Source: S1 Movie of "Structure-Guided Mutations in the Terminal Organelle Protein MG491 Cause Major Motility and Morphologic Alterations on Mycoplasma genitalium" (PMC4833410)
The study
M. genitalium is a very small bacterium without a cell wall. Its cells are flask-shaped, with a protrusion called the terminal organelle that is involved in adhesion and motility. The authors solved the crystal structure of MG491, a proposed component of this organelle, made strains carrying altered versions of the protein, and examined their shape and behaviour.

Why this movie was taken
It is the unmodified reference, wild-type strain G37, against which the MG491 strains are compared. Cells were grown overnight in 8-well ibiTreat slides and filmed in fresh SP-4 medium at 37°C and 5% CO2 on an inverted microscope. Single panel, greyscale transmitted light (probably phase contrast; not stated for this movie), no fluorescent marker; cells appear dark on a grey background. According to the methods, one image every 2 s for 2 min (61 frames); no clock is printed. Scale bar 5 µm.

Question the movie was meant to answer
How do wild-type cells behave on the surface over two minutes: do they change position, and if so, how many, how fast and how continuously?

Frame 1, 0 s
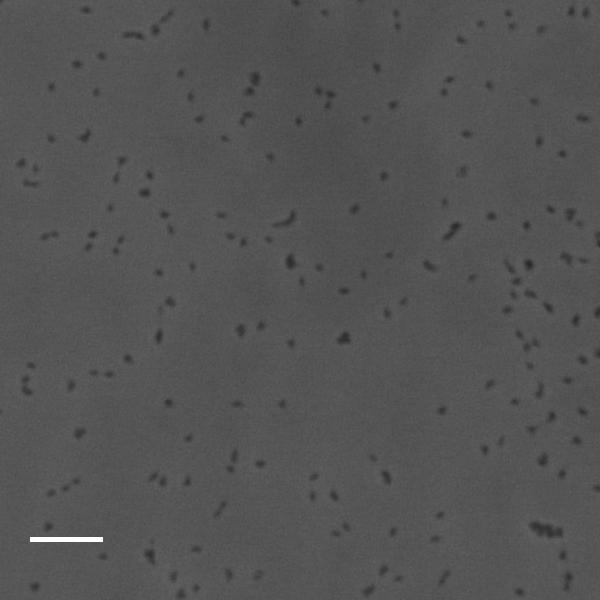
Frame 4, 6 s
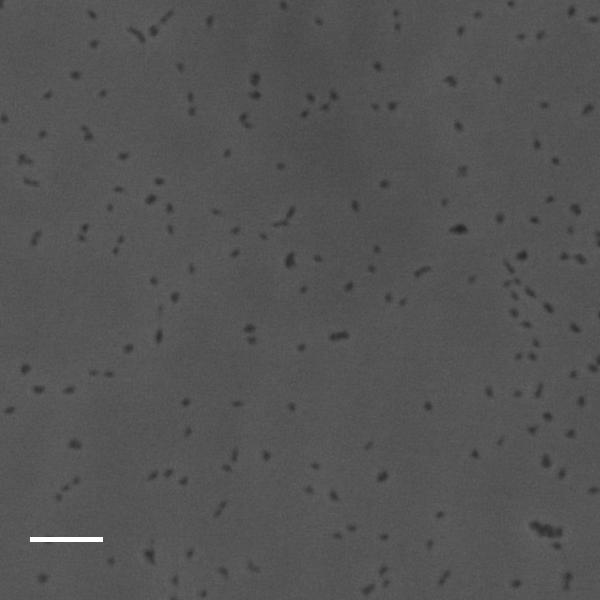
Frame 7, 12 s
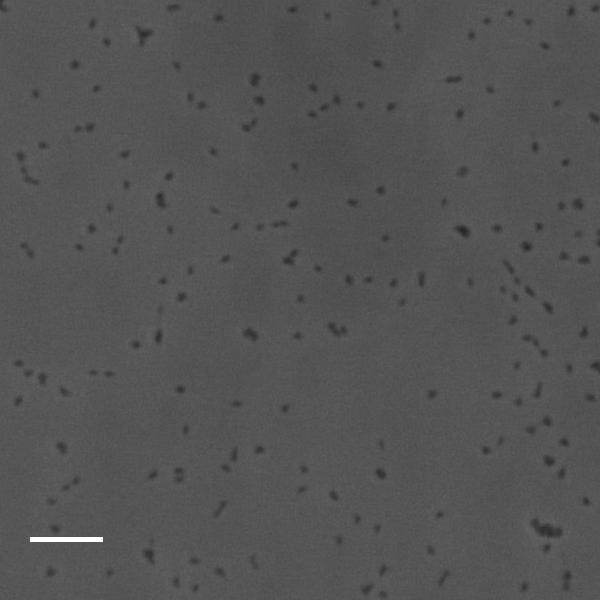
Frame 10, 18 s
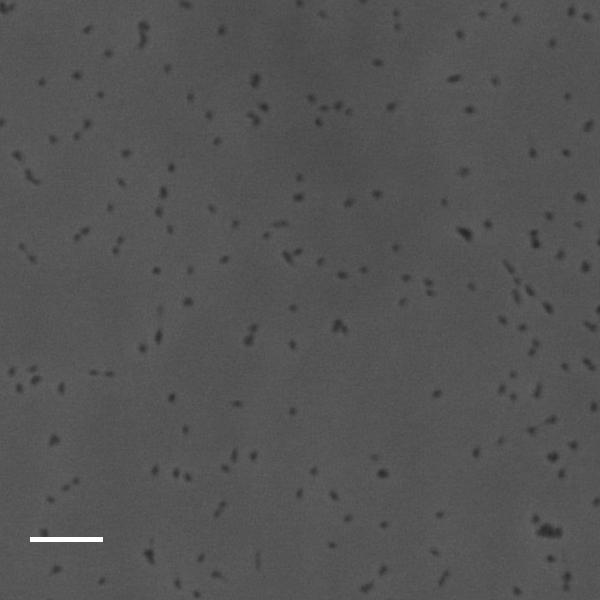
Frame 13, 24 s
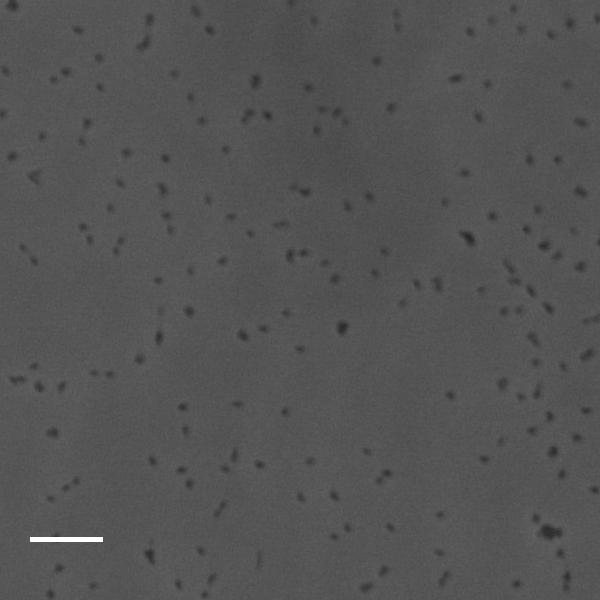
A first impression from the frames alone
A resting cell switches on and becomes a steady small-radius circler. Seen: this cell holds one position to within measurement error from 0 to about 26 s. It leaves between 28 and 34 s and then runs clockwise on a circle of roughly 0.4-0.5 µm radius, one turn in about 18 s, until the end. No cell is seen touching it at the start. The notes read the stationary minority as firmly anchored or non-motile. This cell shows that at least some resting cells are motile cells at rest, and that full speed and a fixed turning sense appear almost at once. The field is slightly blurred around 30-36 s, but a focus change cannot produce repeated circles.

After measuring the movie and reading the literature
A resting mycoplasma starts gliding in circles
One tiny wild-type mycoplasma cell, one of four among about 37 still bodies in this film that clearly start moving, sits still for about 28 seconds and then glides in five clockwise circles, which fits the "resting periods" the paper already reports for 18% of its motile cells.

What cannot be shown comes first: the cell was not filmed moving before its rest, its motor state is invisible, and the trigger is unknown. What is seen is one cell that rests and then circles.

Mycoplasma genitalium glides on surfaces with its terminal organelle. I tracked the cell frame by frame and corrected for stage drift with 31 stuck bodies. For 24 s its position scatters by about 0.010 µm per axis, as little as the best-pinned bodies. It leaves between 28 and 30 s, moves at 0.16 and 0.25 µm/s in its first two steps, averages 0.166 µm/s, and makes 5.0 clockwise turns in 88 s at a radius of 0.48 µm. All 44 angular steps share that sense, though its speed is uneven and 5% of heading changes go the other way. No other body came within 2 µm before or at the start, so it was neither nudged nor replaced. The field softens at that time; blur or 2 px of drift cannot make a 14 px circle. It may have helped trigger the start: 2 of 4 clean starts fall there, 2 do not.

The best reading is a motile cell ending a rest. Four of about 37 still bodies in this movie start cleanly; about 33 do not. Three of the four go on to circle and one does not. At least one clean start was seen in 4 of 5 other movies. Circling is ordinary here: 27 cells make more than two net clockwise turns and 29 more than two counterclockwise. At the observed rate nine in ten resting bodies would stay put to the end even if all could start, so the movie cannot say how many are permanently anchored.

I also tested whether cells keep their turning sense through a rest: 11 of 15 tracker episodes do and 4 do not. That is suggestive, unchecked by eye, and not claimed.

The source already reports the essential fact: 18% of motile wild-type cells show short resting periods, apparently unrelated to division, and in C87S many non-motile cells may be resting ones (Table 3). It gives no durations, tracks or circular paths in text, Methods or Figs 5, 7 and 8. In M. gallisepticum, circles and bends interrupted by short rests were described in 2014 (PMC4207318). What remains is one well-measured example of the onset, which is ordinary as a discovery.

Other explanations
1) Replacement by another glider (2%): nearest body over 2 µm away, continuous track, nothing left behind. 2) Already creeping before 26 s (2%): SD 0.010 µm after drift correction. 3) Focus or stage artefact (below 1%): stuck bodies drift about 2 px in all against a 14 px circle. 4) Focus or mechanical disturbance as trigger (about 10%, compatible with the best explanation): 2 of 4 clean starts (frames 15, 16) fall as sharpness drops (frames 13-17); the other two (32, 39) do not, and the second dip (frames 48-50) has none. Four events cannot decide this. 5) Passive swivelling on a tether (3%): all 44 angular steps share one sense, unlike Brownian motion. 6) End of a division-linked pause (about 10%, compatible): small single body, no split seen; the paper says rests seem unrelated to division.

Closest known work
PMC4833410 (source, opened): resting periods in 18% of wild-type motile cells, the same phenomenon and possibly the same movie; no single-cell trace, duration or circling. PMC4207318 (opened, passages): M. gallisepticum, '60% of cells were moving, interrupted by short resting periods', paths 'mainly of circles and bends'; same combination in a relative. PMC2759538 (opened, passages): M. genitalium wild type 93.8% motile, 0.152 µm/s, two-minute tracks in its Fig 4 (not viewed); cites M. pneumoniae stopping at organelle duplication and resuming. PMC4923136 (opened, passages): cites that MG217 loss changes M. genitalium gliding direction. PMC11984735 (opened, passages): antibody stops motile cells; no spontaneous starts in the passages read. PMC8475190 (opened, passages): nothing on starts. PMC2045215 and PMC1196162 not available. Left as new: only one measured example of the onset.

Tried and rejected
Automatic wild-type starter list (12): rejected the scale-bar artefact at 81,524, the clump at 549,532 and bodies displaced 0.5 µm or less. Phase-correlation drift looked near zero, probably locked to the fixed background; replaced by stuck-body drift, about 2 px. Start rate: 4 clean starts in about 37 still bodies over 100 s, roughly 0.065 per minute; if all could start equally, about 90% would stay still for the remaining 100 s and about 88% for 120 s. The rate comes from the same cells, so it cannot separate an anchored class from slow starters. Rests of 10 s or more (45 of 99; 35 of 88 after drift correction) exceed the paper's 18%, but include clumps and near-stuck bodies and use another definition. Species-wide turning bias: none in this movie (27 against 29); a check shows fewer clockwise cells in other strains, for example 17 of 61 in the complemented strain, not validated and not claimed. In F157A-F158A several candidates are creeping or touching bodies.

